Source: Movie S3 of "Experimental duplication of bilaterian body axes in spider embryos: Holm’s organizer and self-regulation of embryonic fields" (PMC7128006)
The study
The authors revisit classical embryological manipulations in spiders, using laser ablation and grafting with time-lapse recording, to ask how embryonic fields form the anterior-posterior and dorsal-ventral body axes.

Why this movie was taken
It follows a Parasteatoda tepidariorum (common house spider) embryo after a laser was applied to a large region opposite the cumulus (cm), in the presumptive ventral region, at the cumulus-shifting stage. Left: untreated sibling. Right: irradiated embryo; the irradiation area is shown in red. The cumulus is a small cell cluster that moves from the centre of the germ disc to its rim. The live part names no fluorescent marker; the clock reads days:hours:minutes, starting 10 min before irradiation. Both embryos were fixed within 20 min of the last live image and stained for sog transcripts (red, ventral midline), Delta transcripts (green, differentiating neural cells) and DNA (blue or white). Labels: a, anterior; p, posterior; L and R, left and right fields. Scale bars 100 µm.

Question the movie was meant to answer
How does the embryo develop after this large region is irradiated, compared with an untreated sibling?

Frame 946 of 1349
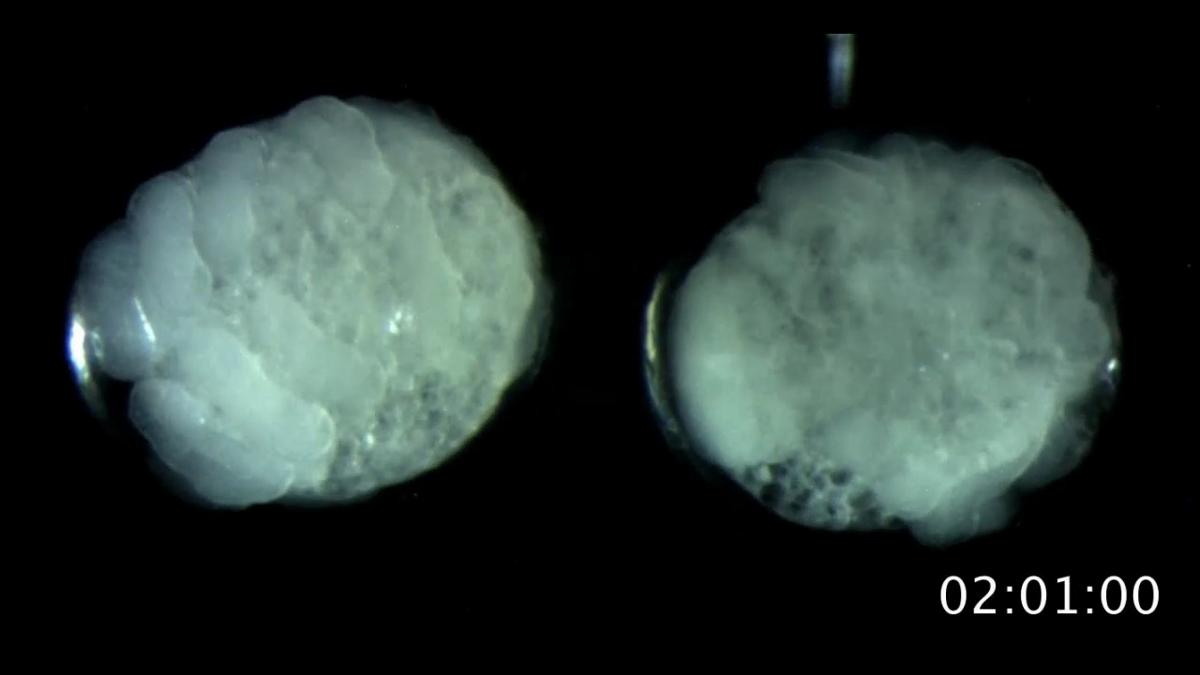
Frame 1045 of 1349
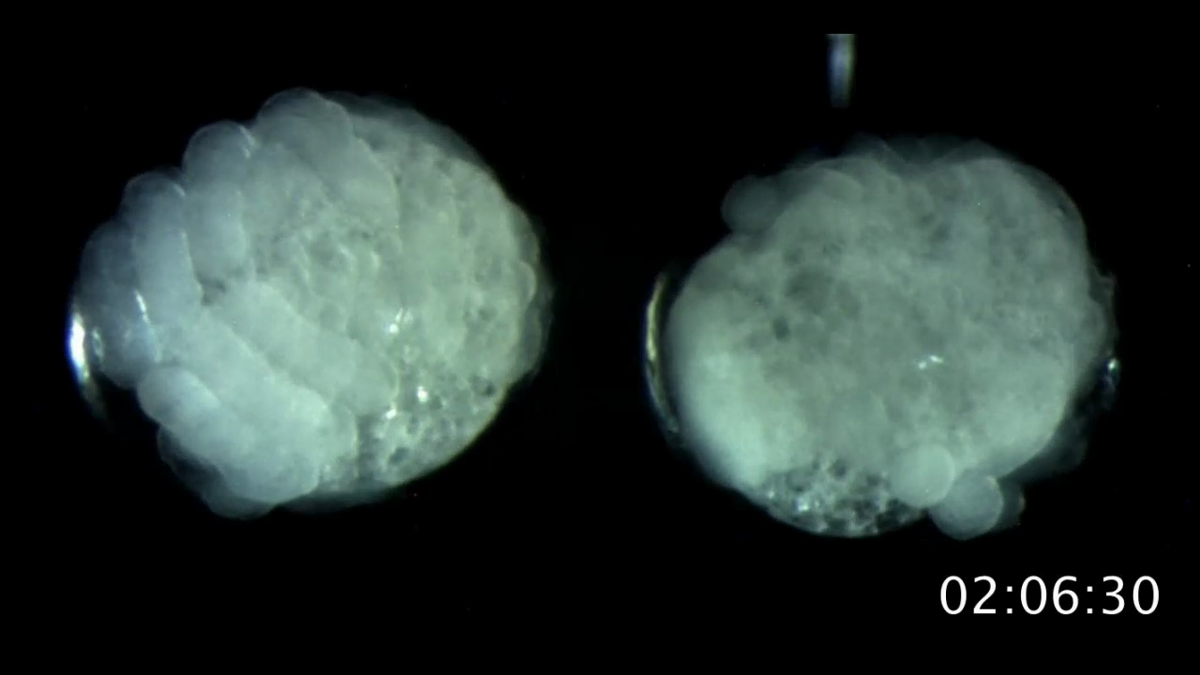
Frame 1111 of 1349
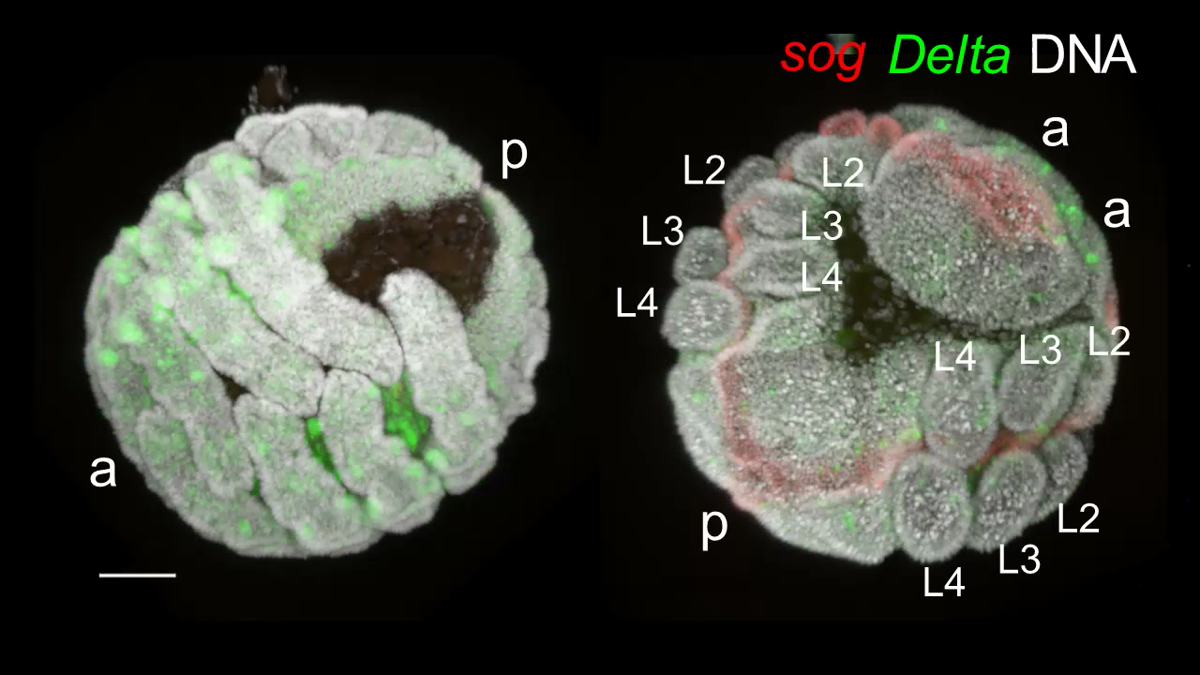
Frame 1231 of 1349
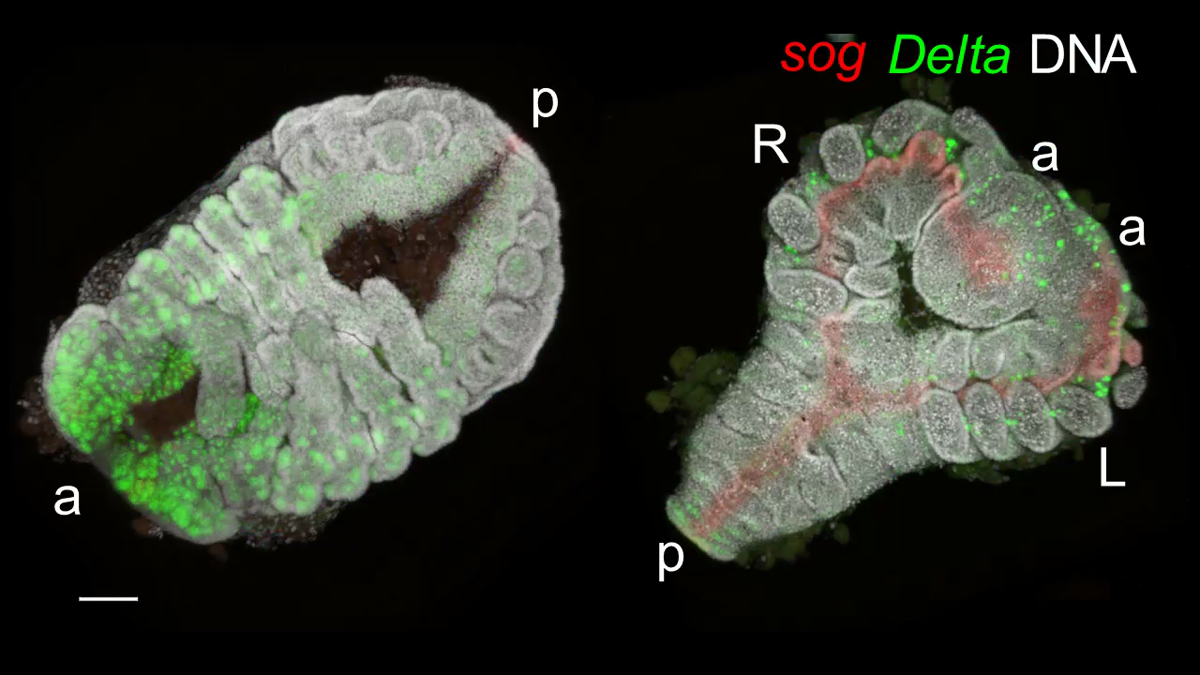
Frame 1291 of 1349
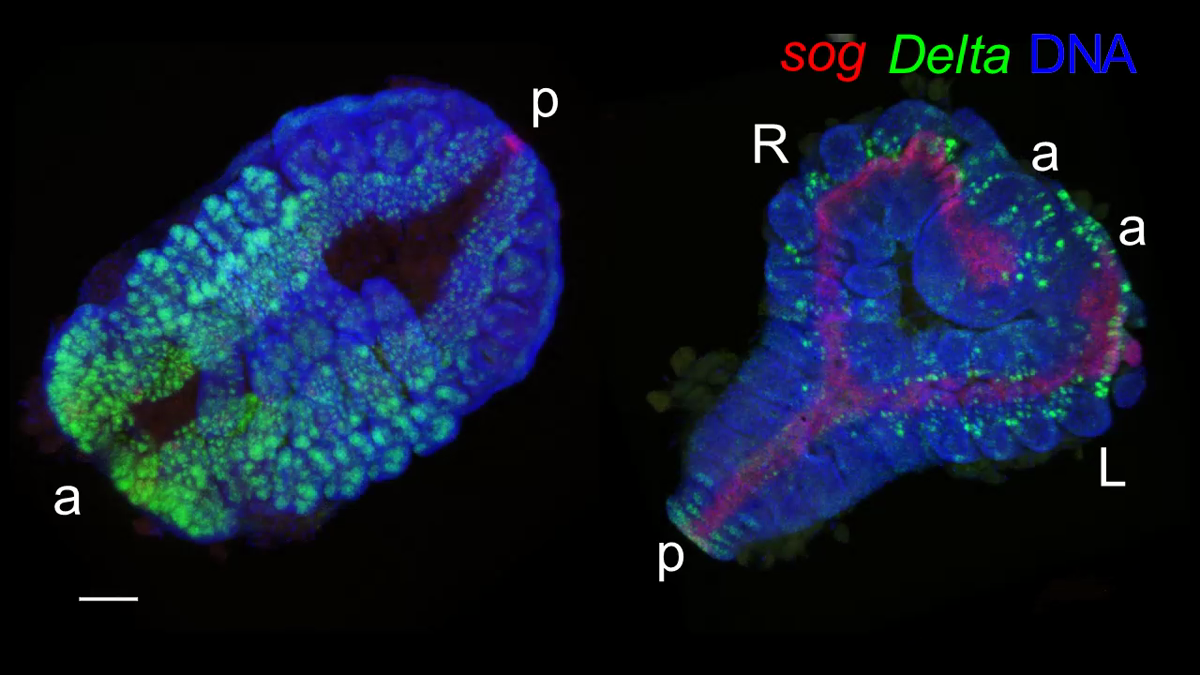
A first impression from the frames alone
One body axis becomes a Y-shaped partial twin, with the fork near the leg-trunk boundary. The fixed embryo shows one sog line along a single posterior trunk, which splits into two sog lines leading to two anterior ends. The fork lies just behind the L4 limb buds, so each arm carries leg segments and the trunk is shared. The fork level may simply reflect how deep toward the disc centre the laser reached, since centre foreshadows posterior. It could instead reflect a tissue boundary, because the posterior region may form from central cells as one separate field whatever the wound depth. The movie cannot separate these explanations.

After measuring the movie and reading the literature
Wounded spider embryo grows two fronts, one tail
In one spider embryo, killing a large patch of the early disc was followed by two leg-bearing fronts joined to one shared abdomen, with the join at least one segment behind the legs, as the authors already report; what sets the level of the join was not tested.

The spider germ disc lays out the future body as rings: rim for head, middle for thorax, centre for abdomen. In this movie a large patch opposite the cumulus was killed, its inner tip a little right of the centre of the embryo outline and drawn close to the embryonic pole by the authors (Fig. 4J). The left and right remnants elongated separately, with two anterior ends labelled by 22:30 h.

The decisive test, graded wounds with segment markers in many embryos, cannot be run here. What follows about cause is therefore inference from one embryo.

The Y itself is seen in 1 of 1 embryo. Three of three strips show a single ridge of the midline marker sog, 3.4 to 4.1 times background, and both arms carry limb buds on both sides. Limits: the trunk ridge is slightly wider and wanders, the marker is patchy at strict thresholds, and the two mounts are the same embryo.

The stated place is wrong by about a segment. On the left arm the fork is 175-193 um, about two bud spacings, behind L4 (by eye, flattened specimen). The right arm agrees in distance but its irregular bud spacing allows one to two. The authors mark O1 on the left arm in front of the fork and state that duplication includes O1. So the fork lies in the abdomen, near but not at the leg-abdomen border.

A fixed fork exactly at that border is thus unlikely. Two readings remain. One is that level follows how deep the split reaches; a tarantula study found mostly prosomal duplications after BMP4 beads but a graft twin with two abdomens, one malformed. That used signals, not wounds, in another species. The other is that tissue made by a shared posterior growth zone stays single, giving early abdominal forks over a range of depths. I favour depth at about 60% and the growth-zone rule at about 25%, and they may act together.

Repeats are thin. Neither other movie repeats the experiment: 0 of 2 small-wound embryos fork, and S2 is a graft. In Fig. 4K, 4 of 5 further embryos are called partially duplicated, but I could read the fork level in none.

Verdict: the observation, including its level, is already in the source paper. What is left is an open, untested question about what sets that level.

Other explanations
1. Fixed fork exactly at the leg-abdomen border: about 10%. For: the two regions are segmented in different ways, and the fork is nearby. Against: O1 is duplicated in this 1 embryo, and tarantula duplications end inside the prosoma or extend into the abdomen.
2. Softer intrinsic rule, in which tissue made by the shared posterior growth zone stays single, so deep wounds fork at early abdominal level: about 25%. For: prosomal segments form in the disc and later ones from the growth zone, as stated; the fork is behind O1. Against: a graft twin had two abdomens; 1 of 5 embryos in Fig. 4K carries two 'p' labels, though those could mark directions and the still is too coarse. It may act together with wound depth.
3. One midline folded by mounting: under 3%. Against: Y-joined arms in two mounts and limb buds on both sides in 2 of 2 arms. Three-dimensional sections, the proper test, are not available.
4. Display artefact: under 2%. Against: same pattern in two mounts, two renderings and Fig. 4H,I.

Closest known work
Nearest: PMC7128006 (source; opened), the same embryo, the same Y and its level (through O1). Nothing in the observation is left as new; only the question of what sets the level remains.
PMC7128004 (Pechmann 2020, tarantula; opened): 12 grafted embryos with complete or partial duplication, and 85% of 40 BMP4-bead embryos with duplication, mostly within the prosoma; degree tied to timing, position and amount of grafted cumulus. Same: partial twins sharing an abdomen. Differs: signal grafts rather than ablation, another species.
PMC11206446 (opened): abdomen from disc centre; distinct segmentation modes of thorax and abdomen; no twins in the parts read.
PMC8174146 (opened): two-headed Eratigena after temperature shocks (3 of 74 deformed), standard legs L1-L4 plus extra legs between the heads; no defined wound.
PMC4982120 (opened): no twinning in the passages returned.
Holm 1952 and Sekiguchi 1999: not opened; cited by the source for twinning by field separation.

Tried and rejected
Folded single midline: disfavoured by limb buds on both sides of both arms. Two separate midlines in the trunk: not resolved, but fully merged ones are not excluded. Automatic segment counting: failed, inconsistent troughs. Global sog skeleton: broken at stricter thresholds. Fork level in Fig. 4K: unreadable in 5 of 5. Wound depth as a fraction of disc radius: not reliable because of glare and an unmarked pole. My first draft gave the wound-depth reading 75%; lowered because n is 1 and depth was not varied.

